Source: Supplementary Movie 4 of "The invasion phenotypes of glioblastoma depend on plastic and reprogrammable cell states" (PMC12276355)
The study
The authors use patient-derived human glioblastoma cell cultures, grafted into mice and zebrafish embryos, to ask what determines the route by which tumour cells invade the brain, and test candidate genes by knockout or over-expression.

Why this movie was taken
It is one of a set of zebrafish xenograft movies comparing tumour cells with different ANXA1 status. Here, GFP-tagged U3013MG cells with ANXA1 knocked out by CRISPR/Cas9 were injected into embryos at 1 day post fertilization. Green is GFP in the tumour cells; grey is taken to be the blood vessels, labelled by the kdrl:mCherry transgene in a pigmentless (Casper) strain. Single panel, embryonic brain. The methods describe confocal time-lapse imaging for 24 h, at 24 h after injection; whether this file covers the full 24 h is not stated. The file has 42 frames; no clock or scale bar is visible in the frames supplied, and the frame interval is not given.

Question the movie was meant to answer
How do ANXA1-knockout tumour cells move in the living brain, and where are they relative to the blood vessels over time?

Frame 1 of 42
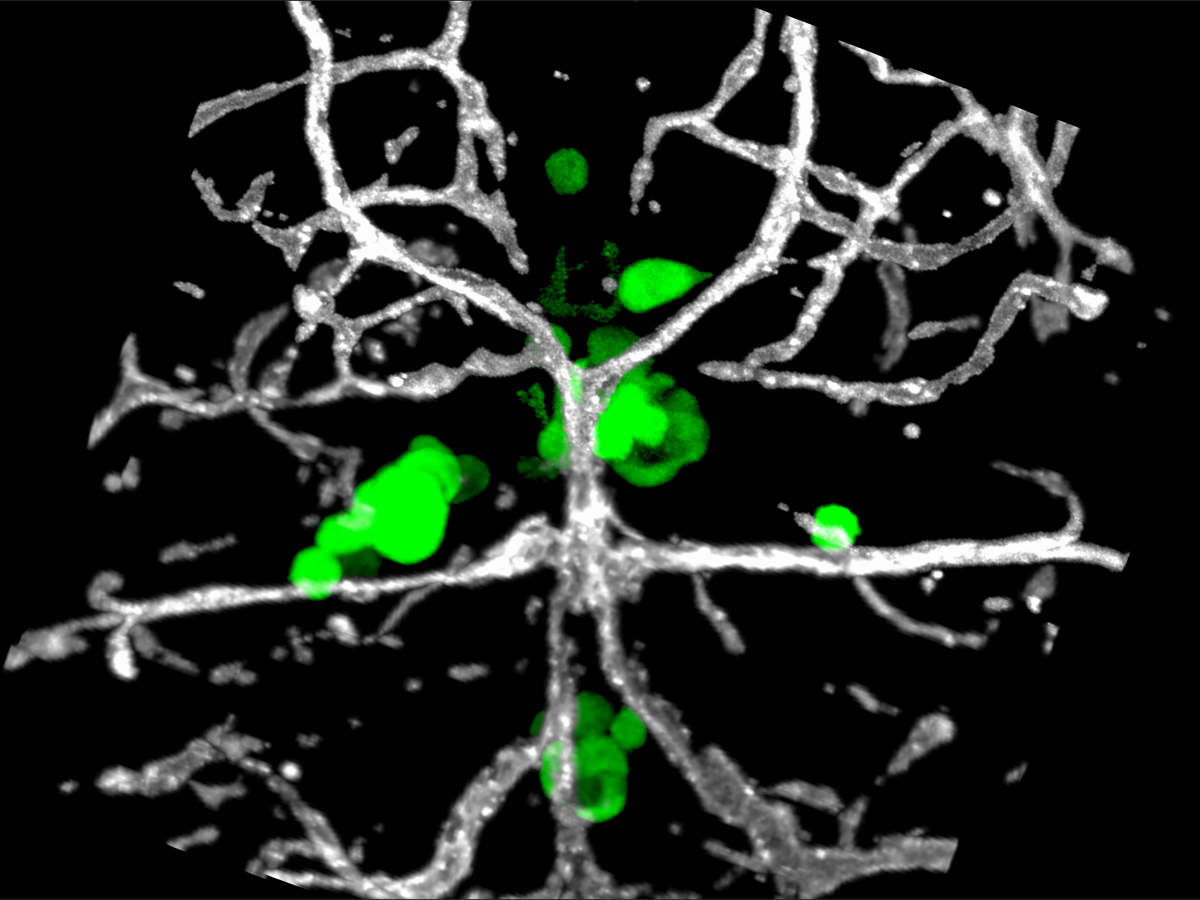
The system is a human tumour graft in a living zebrafish brain: GFP-tagged glioblastoma cells lie among a young vascular network whose endothelial cells carry kdrl:mCherry. Endothelial tubes converge on a midline trunk, probably part of the dorsal venous drainage, while finer branches supply the tissue on both sides. In mammalian brain, glioblastoma cells can spread along the outside of vessels, using endothelium and its matrix as a track, or move through the surrounding neural tissue. ANXA1 encodes a calcium-dependent membrane-binding protein linked to adhesion and migration in other cells, so its knockout tests whether these cells still hold to and follow vessels.

At the start the tumour cells are mostly rounded and grouped, with little sign of elongation along endothelium. One compact cluster lies beside a transverse vessel, another at the midline where branches join, and a third around the paired vessels beyond it. A few cells are solitary. One has a tapered end pointing toward an oblique branch, suggesting polarity, though not yet movement. Many cells are therefore near vessels, but this appears to be a depth projection, so overlap cannot prove contact, and their positions may partly reflect where they were deposited.

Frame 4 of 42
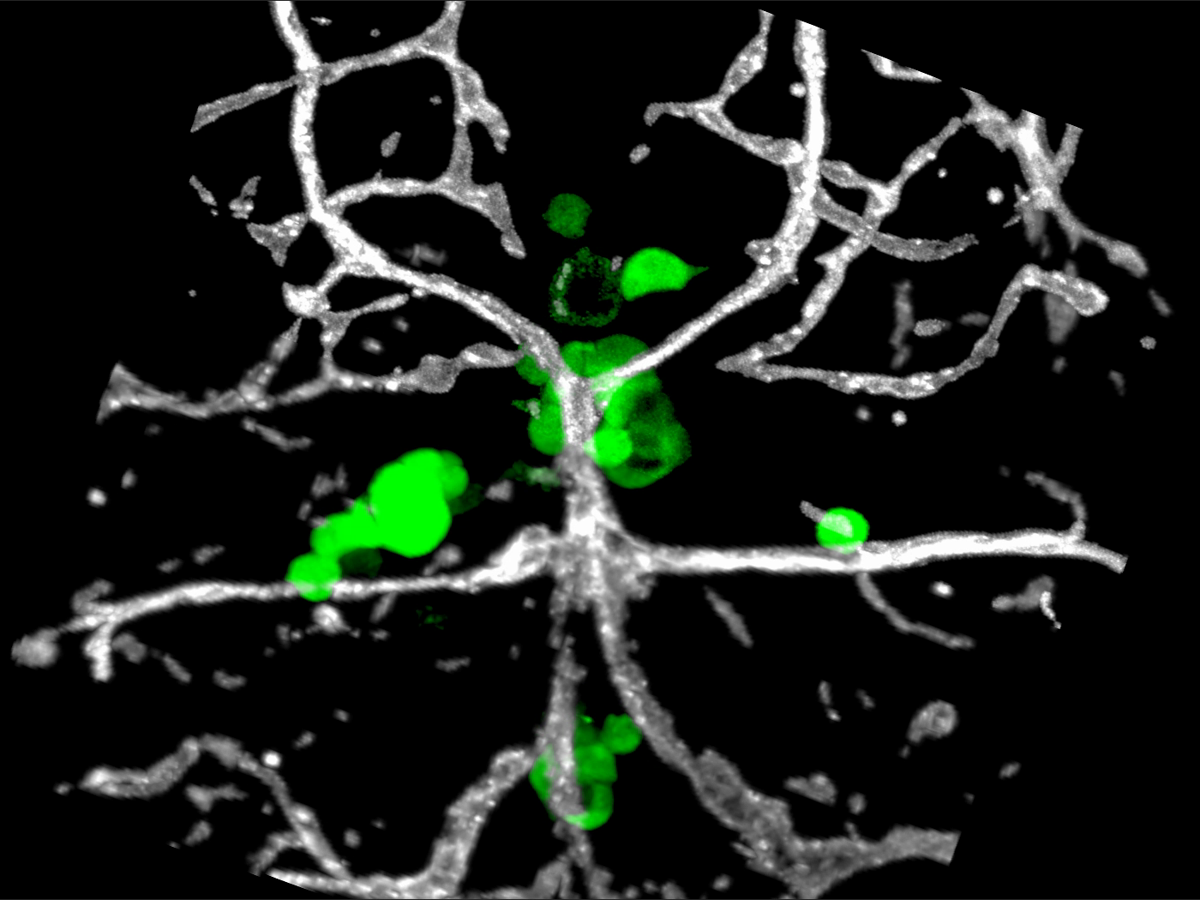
The knockout cells are changing shape and shifting locally, but none is clearly travelling along a vessel yet. The solitary round cell ahead of the midline junction moves steadily toward it by about one cell diameter, more than the neighbouring vessels shift. It makes this move through a vessel-free gap without elongating, so it could be crawling or being carried by tissue deformation.

The tapered cell keeps its process toward the oblique branch while its body shortens and rounds. The gap to that branch widens slightly, so polarity has not become attachment or advance. In the midline cluster, cells rearrange around the trunk: the bright mass beside it resolves into a smaller round cell. This fits loose cell–cell contacts, though projection could hide sliding along endothelium.

A faint, granular GFP shell between the solitary and tapered cells closes into a more complete ring, perhaps a dying or vacuolated cell. The main vessels persist; fainter fragments disappear, but vessel pruning cannot be separated from lost imaging depth.

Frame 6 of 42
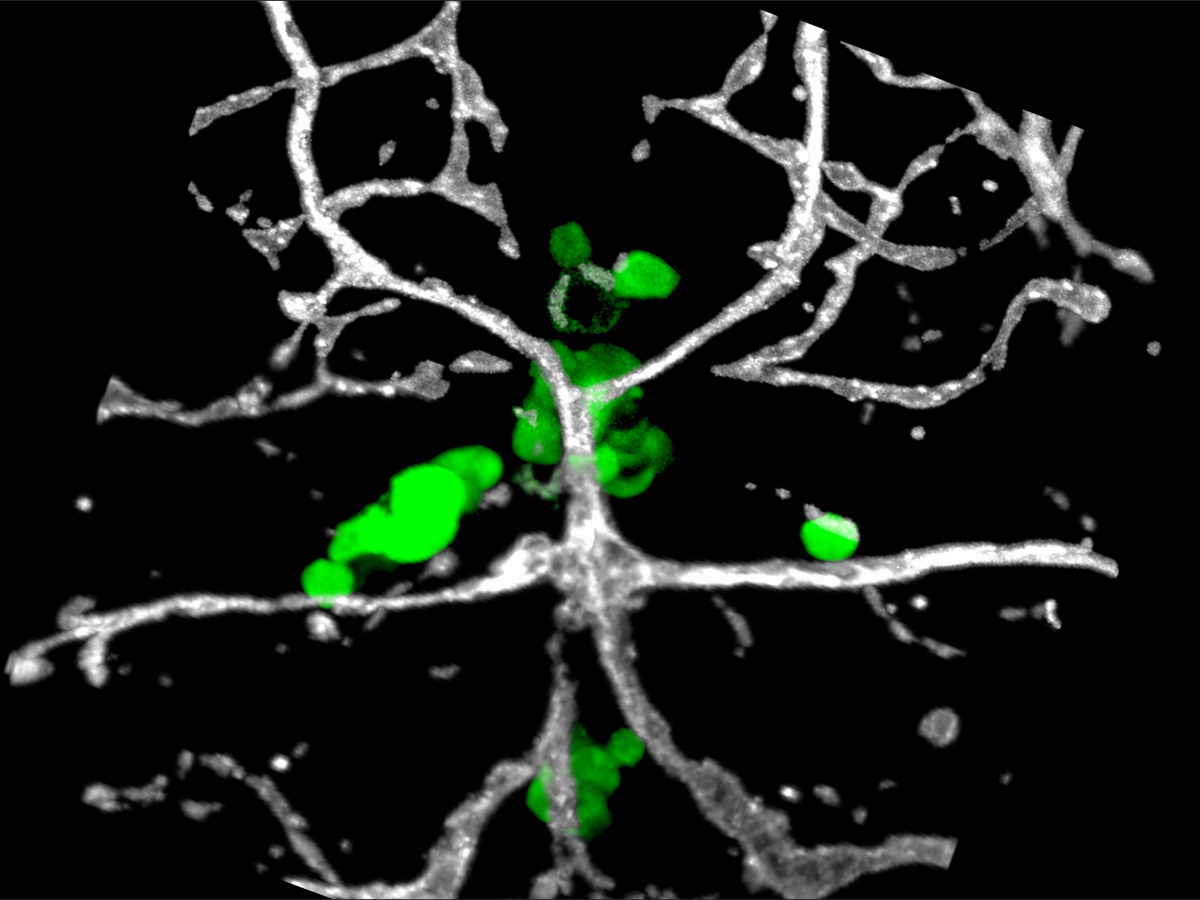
The knockout cells are mostly remodelling in place, but the cluster beside the transverse vessel starts to move as a unit. A rounded lobe pushes toward the midline and turns the group into a longer chain, its leading end entering vessel-free tissue. The small cell at the other end, still over the vessel, slips the same way by a third to a half of its own width while the local wall does not. The rear cell may be crawling, or being towed by its neighbours. The lone cell on the opposite side also edges toward the midline, so shared tissue deformation could contribute.

The solitary cell ahead of the junction keeps approaching and now abuts the granular ring, still without elongating. The neighbouring tapered cell has withdrawn its point and become blunt, so its earlier polarity was transient and gained no hold on the oblique branch.

The ring's rim now carries more signal in the vessel channel along with GFP. That makes a simple dying tumour cell less certain: debris, autofluorescence or a host phagocyte holding GFP are also possible. The midline cluster reshuffles but stays around the trunk, which could mean residual adhesion or merely confinement.

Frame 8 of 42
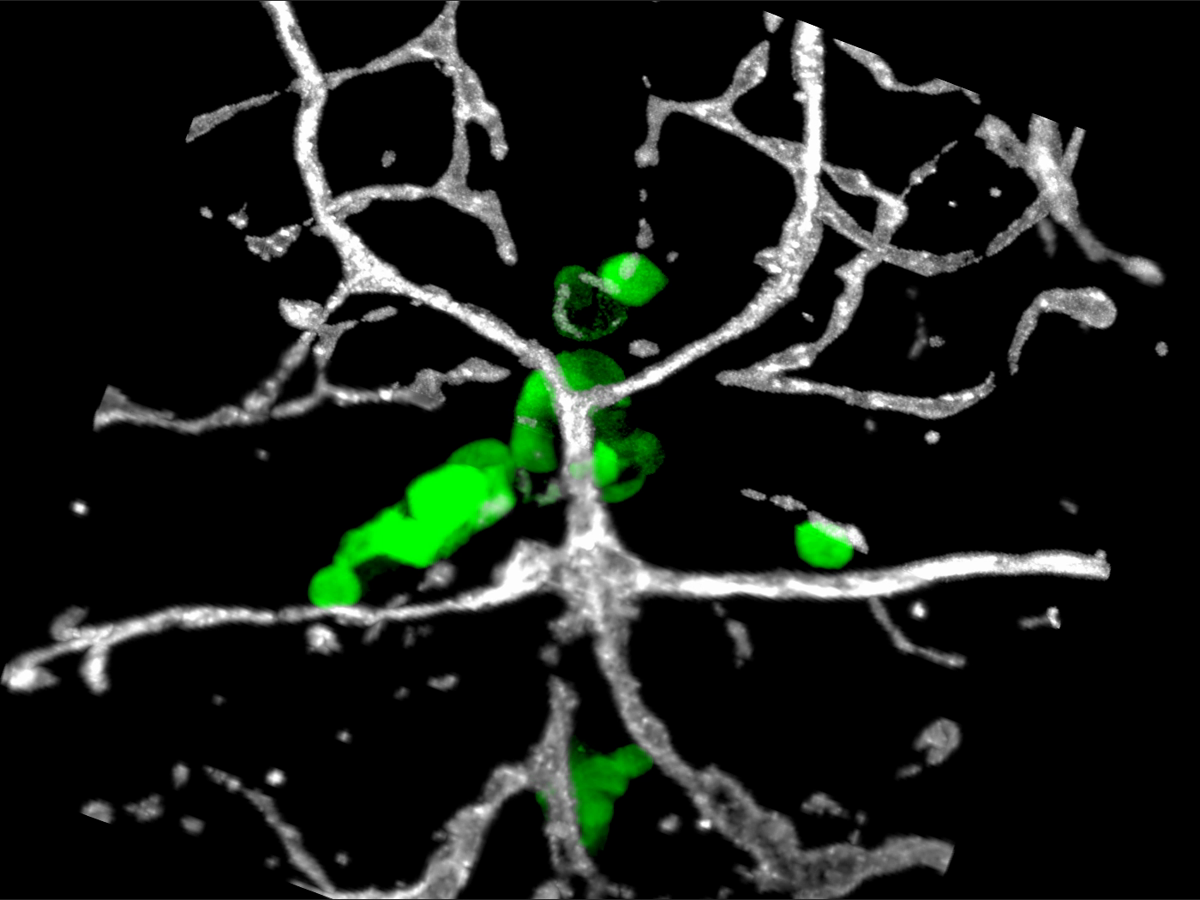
The knockout cells are joining one another rather than spreading out along vessels. In the chain beside the transverse vessel, the bulk advances toward the midline until its leading end meets the midline cluster. The rear cell slips along its vessel the same way by about a quarter of its width, joined to the bulk only by a narrow neck, so it lags and the chain is being stretched. The vessel wall does not make this shift, which suggests active movement with cell–cell adhesion, the rear cell probably being pulled; sliding of the tissue layer holding the cells remains possible.

Ahead of the junction, the solitary round cell slides onto the granular ring while the formerly tapered cell also closes in, away from the oblique branch.

Vessel association is not absent, however. Between the paired vessels, the small round cell that has sat against one wall from the start merges with its group, so the group now reaches both walls as a bridge. A midline cell lies elongated and curved beside the trunk. Both could be using endothelium as a foothold, but neither is seen travelling along it, and projection leaves contact unproven.

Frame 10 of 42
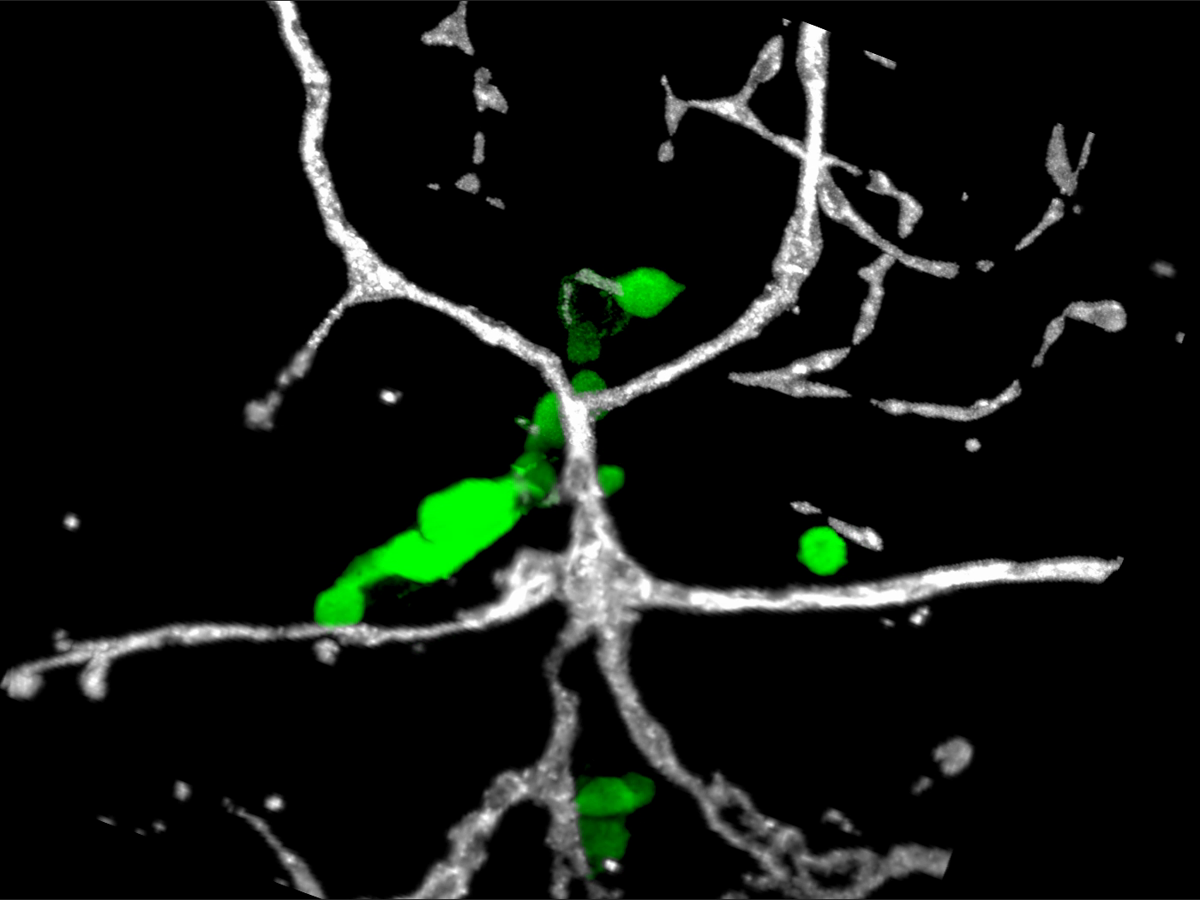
A rounded knockout cell crosses vessel-free tissue while the others hold together as a connected group. The solitary cell passes over or through the granular ring, which barely moves, and emerges on the junction side. Since the first frame it has covered about three diameters relative to the trunk, at a fairly steady pace and without elongating. Amoeboid-like crawling would fit; a cell carried in a fluid-filled brain space could look the same.

In the chain beside the transverse vessel, the bulk advances only slightly. Its neck to the rear cell thickens instead of thinning, so the stretching eases, as if cell material or a neighbour filled the gap. The rear cell now moves with the vessel, which fits attachment but also passive carriage.

The bright cell beside the ring re-forms a point toward the oblique branch, so its polarity is intermittent. Across the midline, the lone cell rounds up, and its gap to the transverse vessel widens to about a fifth of its width. Between the paired vessels, the arm pulls slightly off its wall and resolves into what look like two cells, one lying across the gap; division is possible but not shown.

The fainter midline cells shrink or vanish as many fine vessels disappear too, so a change in imaging depth or signal is likelier than death or departure.

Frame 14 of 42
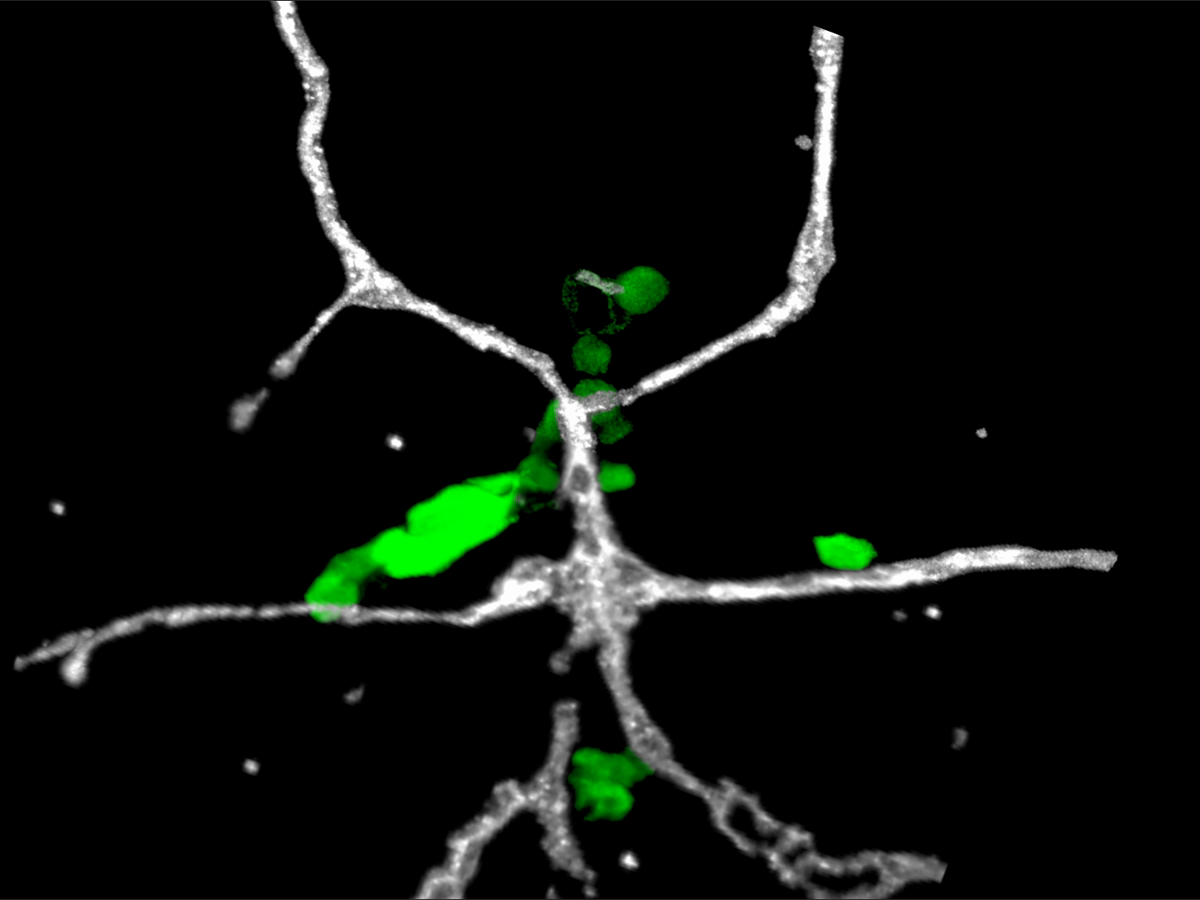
The knockout cells remain largely in place, but the lone cell beside the transverse vessel regains its association with the wall. It changes from round to flattened and angular, its long axis roughly parallel to the endothelium. It shifts about half a cell diameter away from the midline, but the wall's own markings appear to shift by nearly as much, so this is carriage more than travel. The gap closes mostly because the vessel moves toward the cell. Spreading on endothelial matrix is plausible, but compression could contribute, and contact is unproven.

In the chain, the front holds its place, with a tapered tip still reaching the midline cells, while the rear end shifts back to overlap the vessel. The pair between the paired vessels draws into a compact, lobed group whose arm meets its wall again, so it bridges the two vessels in projection.

The solitary rounded cell slows and stops just beyond the ring, a short gap from the junction cells.

The fine vessels disappear progressively, and one paired vessel appears broken near the junction. Because the cell beside the ring also dims as its point disappears, shifting imaging depth is likelier than widespread pruning.

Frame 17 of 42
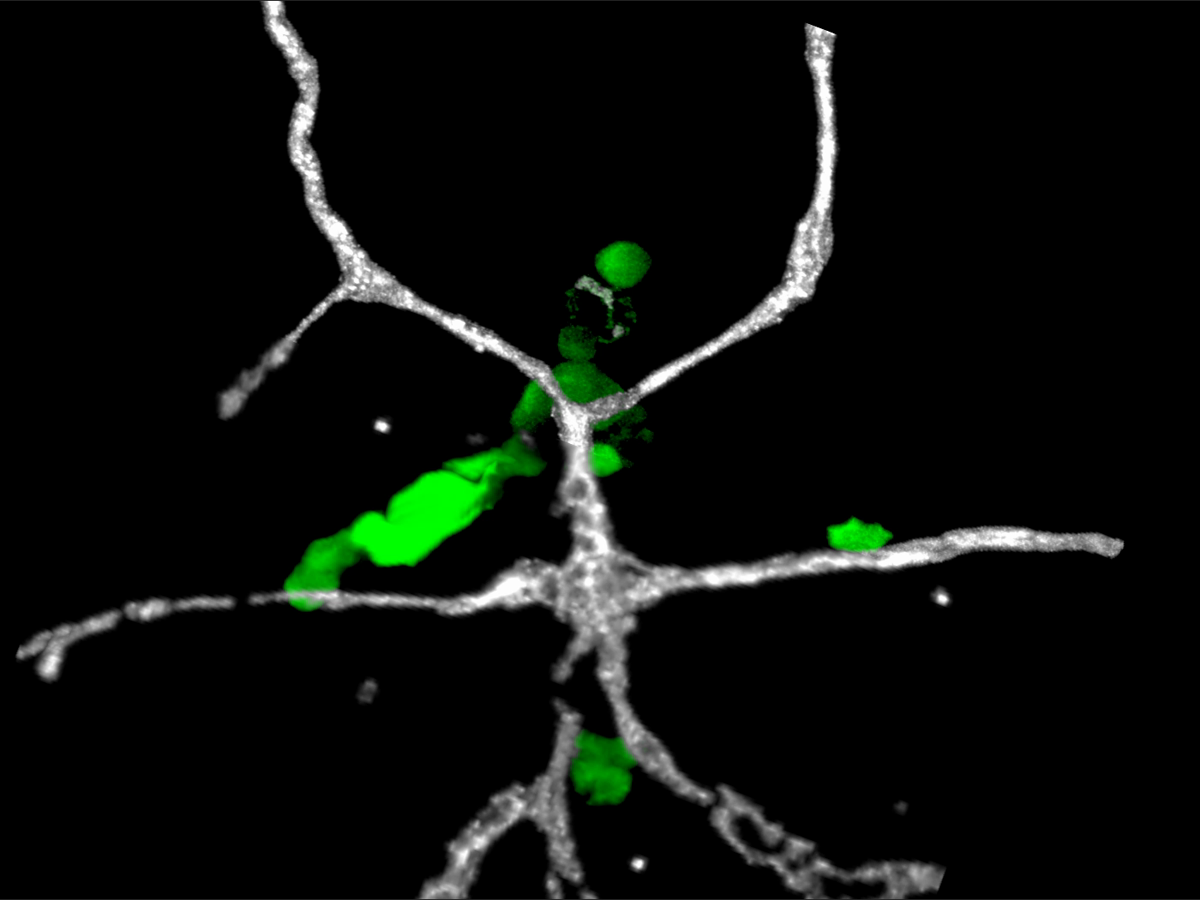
The lone knockout cell is settling against the transverse vessel: it flattens along the wall, its gap to the vessel disappears in projection, and short points appear on its free edge, probably small protrusions. Most of its displacement matches the vessel's own shift, so this supports adhesion or spreading more than travel along the wall.

Ahead of the junction, a faint cell broadens between the diverging branches until it meets the solitary rounded cell. That cell has now crossed from well ahead of the junction to its tumour neighbours without following a vessel, and cell–cell contact rather than endothelium is where it ends.

A small midline cell gains ground along the trunk, by somewhat under one diameter toward the junction, and rounds up beside it. Guided crawling is possible, but nearly all the tumour cells shift the same way relative to the trunk, so tilt or tissue deformation could explain much of it.

The chain's bulk recedes from the midline alongside its local vessel, and its link to the junction cells narrows to a slight gap, suggesting weakening cell–cell contact. The bright round cell rolls or slides around the granular ring without elongating, moving away from the junction.

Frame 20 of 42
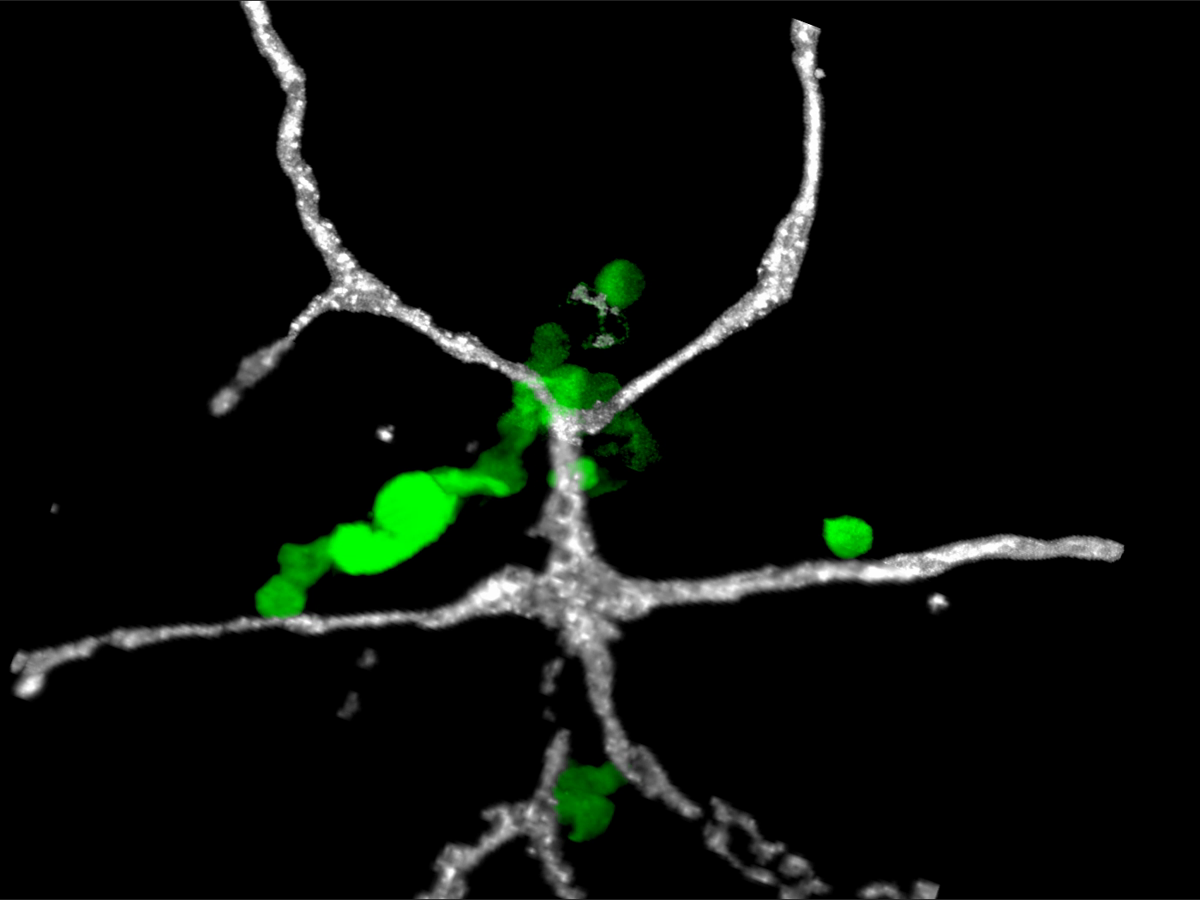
The knockout cells loosen their spread shapes while rebuilding links to one another. The lone cell beside the transverse vessel pulls in its points and rounds up over the second half of the interval, with no real travel along the wall. Its flattening was therefore transient, which weakens the earlier idea that it was settling, though it stays beside the vessel. Retraction of protrusions or loss of grip would explain this; rounding before division is possible, but no division is seen.

In the chain, the bulk contracts into two rounded lobes, probably two cells, while its narrow front process again joins the junction cells. The gap I read as weakening contact was therefore temporary. The small midline cell comes to lie across the trunk, so that its GFP shows on both sides; it could be curving around the vessel, but a tilt of cells at different depths would create the same overlap.

The granular ring's GFP drops out and then returns, while its vessel-channel remnants persist. Its signal therefore hovers near the detection limit, and its absence in any one frame says little about clearance. The break in the transverse vessel near the chain's rear closes, so it was probably a signal gap rather than pruning.

